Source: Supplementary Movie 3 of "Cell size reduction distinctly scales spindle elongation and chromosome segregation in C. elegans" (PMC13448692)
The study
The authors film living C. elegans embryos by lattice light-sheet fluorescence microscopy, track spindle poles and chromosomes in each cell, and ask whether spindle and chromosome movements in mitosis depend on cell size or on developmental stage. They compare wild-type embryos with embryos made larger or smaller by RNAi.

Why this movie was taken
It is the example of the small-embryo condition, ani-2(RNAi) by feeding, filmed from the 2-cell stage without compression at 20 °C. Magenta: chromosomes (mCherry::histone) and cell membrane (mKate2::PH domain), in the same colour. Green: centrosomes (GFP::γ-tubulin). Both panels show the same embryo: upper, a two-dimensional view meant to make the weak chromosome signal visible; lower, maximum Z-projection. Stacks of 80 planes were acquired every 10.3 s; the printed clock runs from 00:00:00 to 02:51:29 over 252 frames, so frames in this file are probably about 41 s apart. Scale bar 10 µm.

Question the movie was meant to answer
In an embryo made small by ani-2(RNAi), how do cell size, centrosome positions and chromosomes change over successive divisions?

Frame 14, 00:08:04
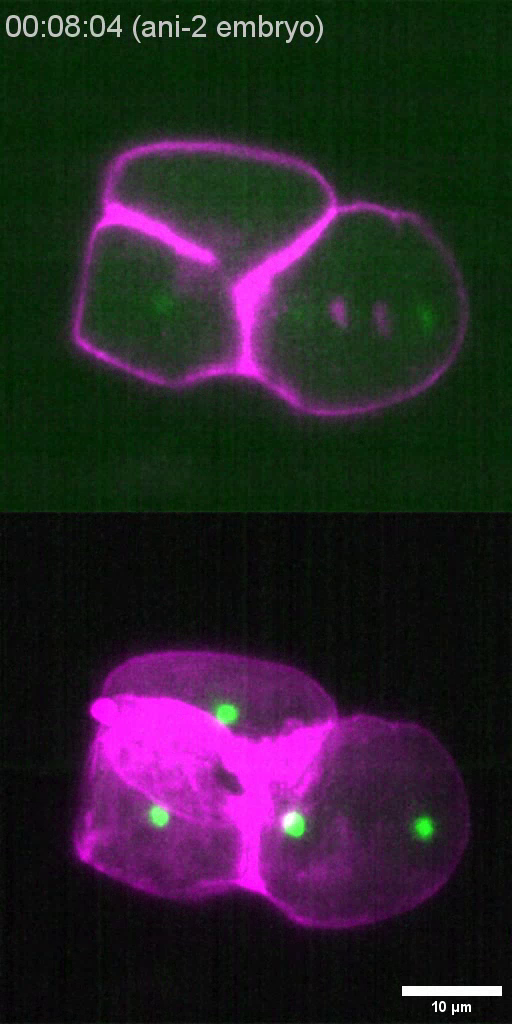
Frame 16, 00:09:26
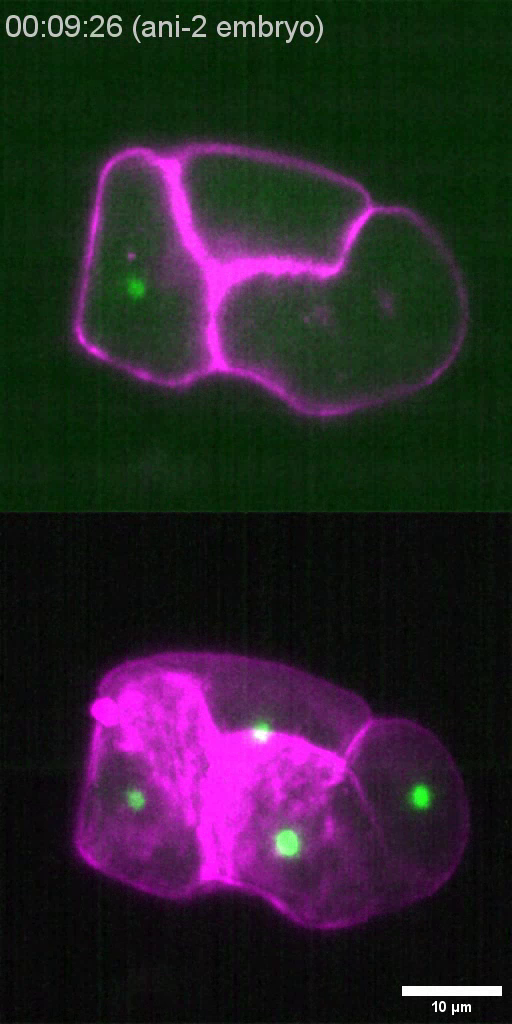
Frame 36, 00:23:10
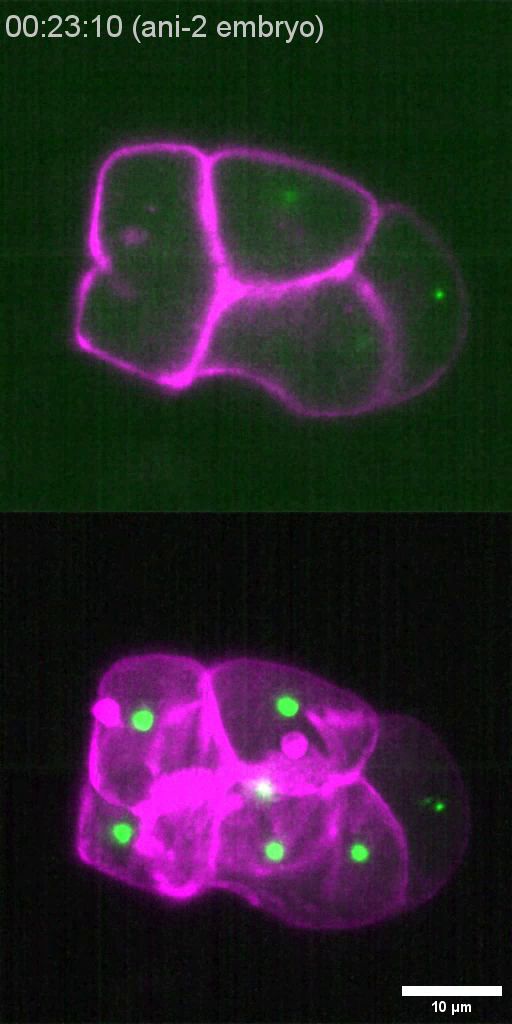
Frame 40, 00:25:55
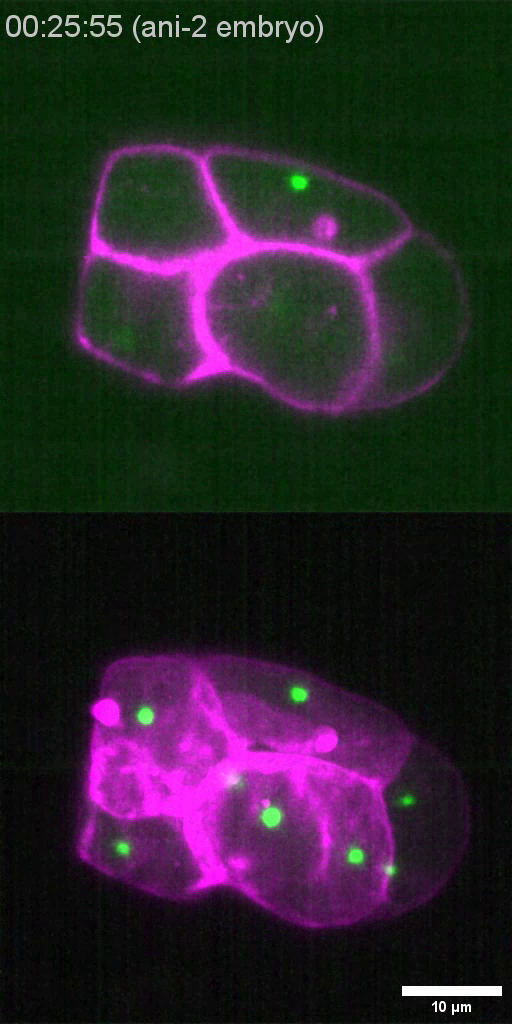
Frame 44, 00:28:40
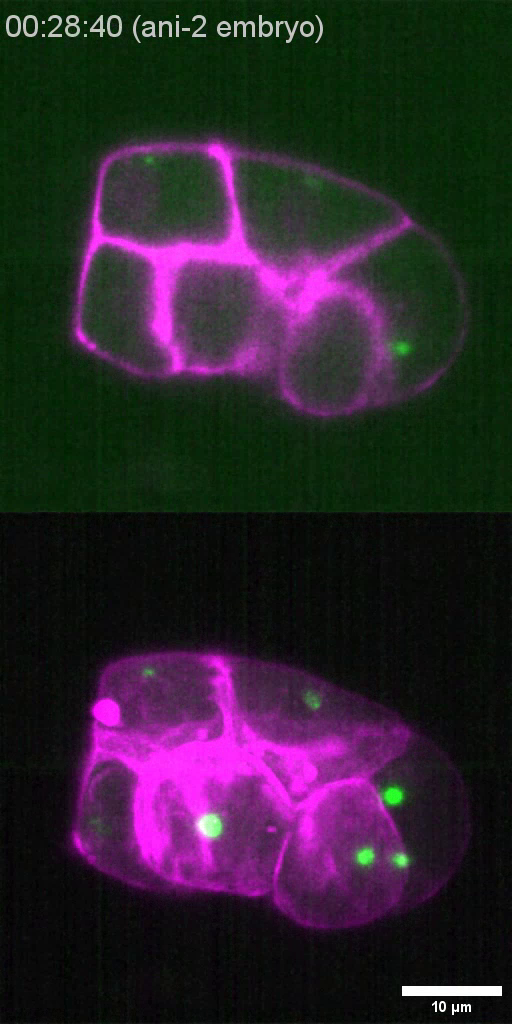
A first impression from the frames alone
Fold-elongation of the spindle stays near 1.5–1.8 while absolute length halves; the germline P cells tend to sit lower. The measured pole spacings just before and at the end of anaphase give similar ratios in somatic cells of very different size: ABa 8 to 13 µm, EMS 9 to nearly 16, AB granddaughters 7.5 to 11.5–12.5, MS 7.4 to 12, E 7 to 12, C 6 to 11, an ABp descendant 6.3 to 11.5, a later gut precursor 4.4 to 8. P1 (11 to 14), P2 (7 to 11) and P3 (5.3 to 8) give about 1.3–1.6. This would fit anaphase elongation being set in proportion to the starting spindle, by one rule across stages, with a possible lineage exception. The distances are projected and P1's starting value may already be early anaphase, so the germline part is the weaker claim.

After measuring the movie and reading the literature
Spindles elongate about 1.6-fold, with exceptions
On average, spindles in worm embryo cells of very different sizes lengthen by a similar fold (about 1.6 in the authors' 3D table for normal and enlarged embryos); this is close to what was already published, it is less constant in the small-embryo condition shown here, and a lower value in germline cells is not established.

The deciding test, per-cell 3D ratios by volume and lineage, could not be run: the movie is a projection and the per-cell data file was unavailable.

As the worm embryo divides, its cells and spindles shrink. The first reader noted that in this ani-2(RNAi) embryo each spindle still lengthens by a similar fold, about 1.5 to 1.8, with germline P cells lower.

I tracked poles of 11 cells. Absolute lengths fall: EMS ends near 15.5 µm, E near 12, P3 near 8. With one start rule, eight somatic cells spread from 1.7 to 2.4, only two of them within the band, and three P cells give 1.6 to 1.7. The tight band is not in these pixels. It also depends on start frame: P1 gives 1.6 from its pre-elongation level and 1.3 from anaphase onset. A fixed tilt cancels in a ratio; a changing tilt does not.

The authors' 3D averages are more informative. From Table S3 I computed 1.54 to 1.63 in wild type and 1.57 to 1.68 in large embryos (12 of 12 stage means). In ani-2, the condition filmed here, the ratio climbs from 1.31 at 2-cell (8 spindles) to 1.59 at 64-cell. The reader's own refutation test, dependence on stage, is met in that condition's averages. But the authors' single AB traces go the other way: about 1.4 in ani-2 and 1.3 in wild type. Nine single traces in Fig. S2 run from about 1.3 to 1.8. I therefore hold the ani-2 drop as a lead only.

I infer that final length and onset length each follow cell size, and that a near-constant mean fold is the by-product. No experiment here changes starting length alone, so the cause is untested.

The germline exception is weak. Three P cells in one embryo lie lowest (p = 0.012), and P2 is below EMS in the wild-type movie. Yet from anaphase onset P1 resembles the authors' somatic AB traces, and the spread of their 4-cell data implies P2 should end at 12.9 µm or more if sampled in proportion, against 10.9 projected here. Foreshortening is likely but not measured.

Proportional elongation is not new. A review states that elongation amplitude scales linearly with spindle and cell size in these embryos, citing Hara and Kimura 2009, and a referee made a similar point. What I did not find stated is the low mean fold in the largest ani-2 cells.

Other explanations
1. One fold rule set by the starting spindle (first reader): about 0.2. For: 12 of 12 wild-type and C27D9.1 means at 1.54-1.68. Against: ani-2 means 1.31-1.59; single traces about 1.3-1.8 (n = 9), higher in C27D9.1 than in the same wild-type cell in 3 of 3; the fold depends on the start chosen, since poles separate before anaphase onset in big cells (metaphase/initial 1.65-1.80 at 2-cell, 1.22-1.37 from 8-cell on in wild type, ani-2 and C27D9.1; a check, Fig. S1).

2. True germline exception: about 0.15. For: 3 of 3 P cells lowest in this embryo; P2 below EMS in the wild-type movie. Against: one embryo, 2D; at anaphase onset P1 here (about 1.3) is close to the authors' AB traces (about 1.3 wild type, 1.4 ani-2), and the ani-2 2-cell mean pooling AB and P1 is 1.31; if P2 is a quarter of 4-cell measurements, the 4-cell SD puts mean P2 final length at 12.9 µm or more, against 10.9 here, implying foreshortening, an unusual embryo or under-sampling; lineage variance of wild-type final length is 0.36 against 18 for stage, ratio untested.

3. Changing tilt or choice of start frame makes the P contrast: about 0.65. A fixed tilt cancels; simulated axis change of SD 20 degrees spreads a true 1.6 over 0.85-1.98. P1 moves from 1.6 to 1.3 with start frame. 3D orientation was not measured, so this too is inferred.

4. The low ani-2 2-cell mean is a sampling or fitting effect (8 spindles; sigmoid fit questioned by a referee for early stages; late fall of the curve in Fig. S1c; AB trace does not show it): about 0.4.

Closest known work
Nearest opened: PMC8774166 (Cells 2022 review): in C. elegans embryos the amplitude and rate of anaphase spindle elongation scale linearly with spindle and cell size, citing Hara & Kimura 2009. Same: proportional elongation. Differs: no ani-2 breakdown or germline exception in the passages read. Hara & Kimura 2009 itself was not opened.

PMC13448692 (source, opened): same embryos, 3D; prints both lengths, not their ratio, and no germline contrast that I found.

PMC12621997 (bioRxiv 2025, opened): pole separation and chromosome segregation from 1- to 64-cell, with P1, P2 and EMS imaged; about anaphase A versus B, no fold ratio in the passages read.

PMC6391065 (fission yeast; search listing only, not opened).

Left as new: only the unremarked fall of the ratio in the largest ani-2 cells, unconfirmed per cell.

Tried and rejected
Small-kernel spot detection split saturated centrosomes into rings; replaced by a broader kernel. Automatic pairing gave 326 candidates dominated by poles of different cells; discarded. ABp, the late gut precursor and other late cells were not measured reliably. AB and P1 seeds failed; values read from spot lists in a check. MS, E and C distances after telophase jump to other centrosomes and were excluded. An earlier wish to read the ani-2 2-cell drop as a firm exception was weakened by Fig. S2.

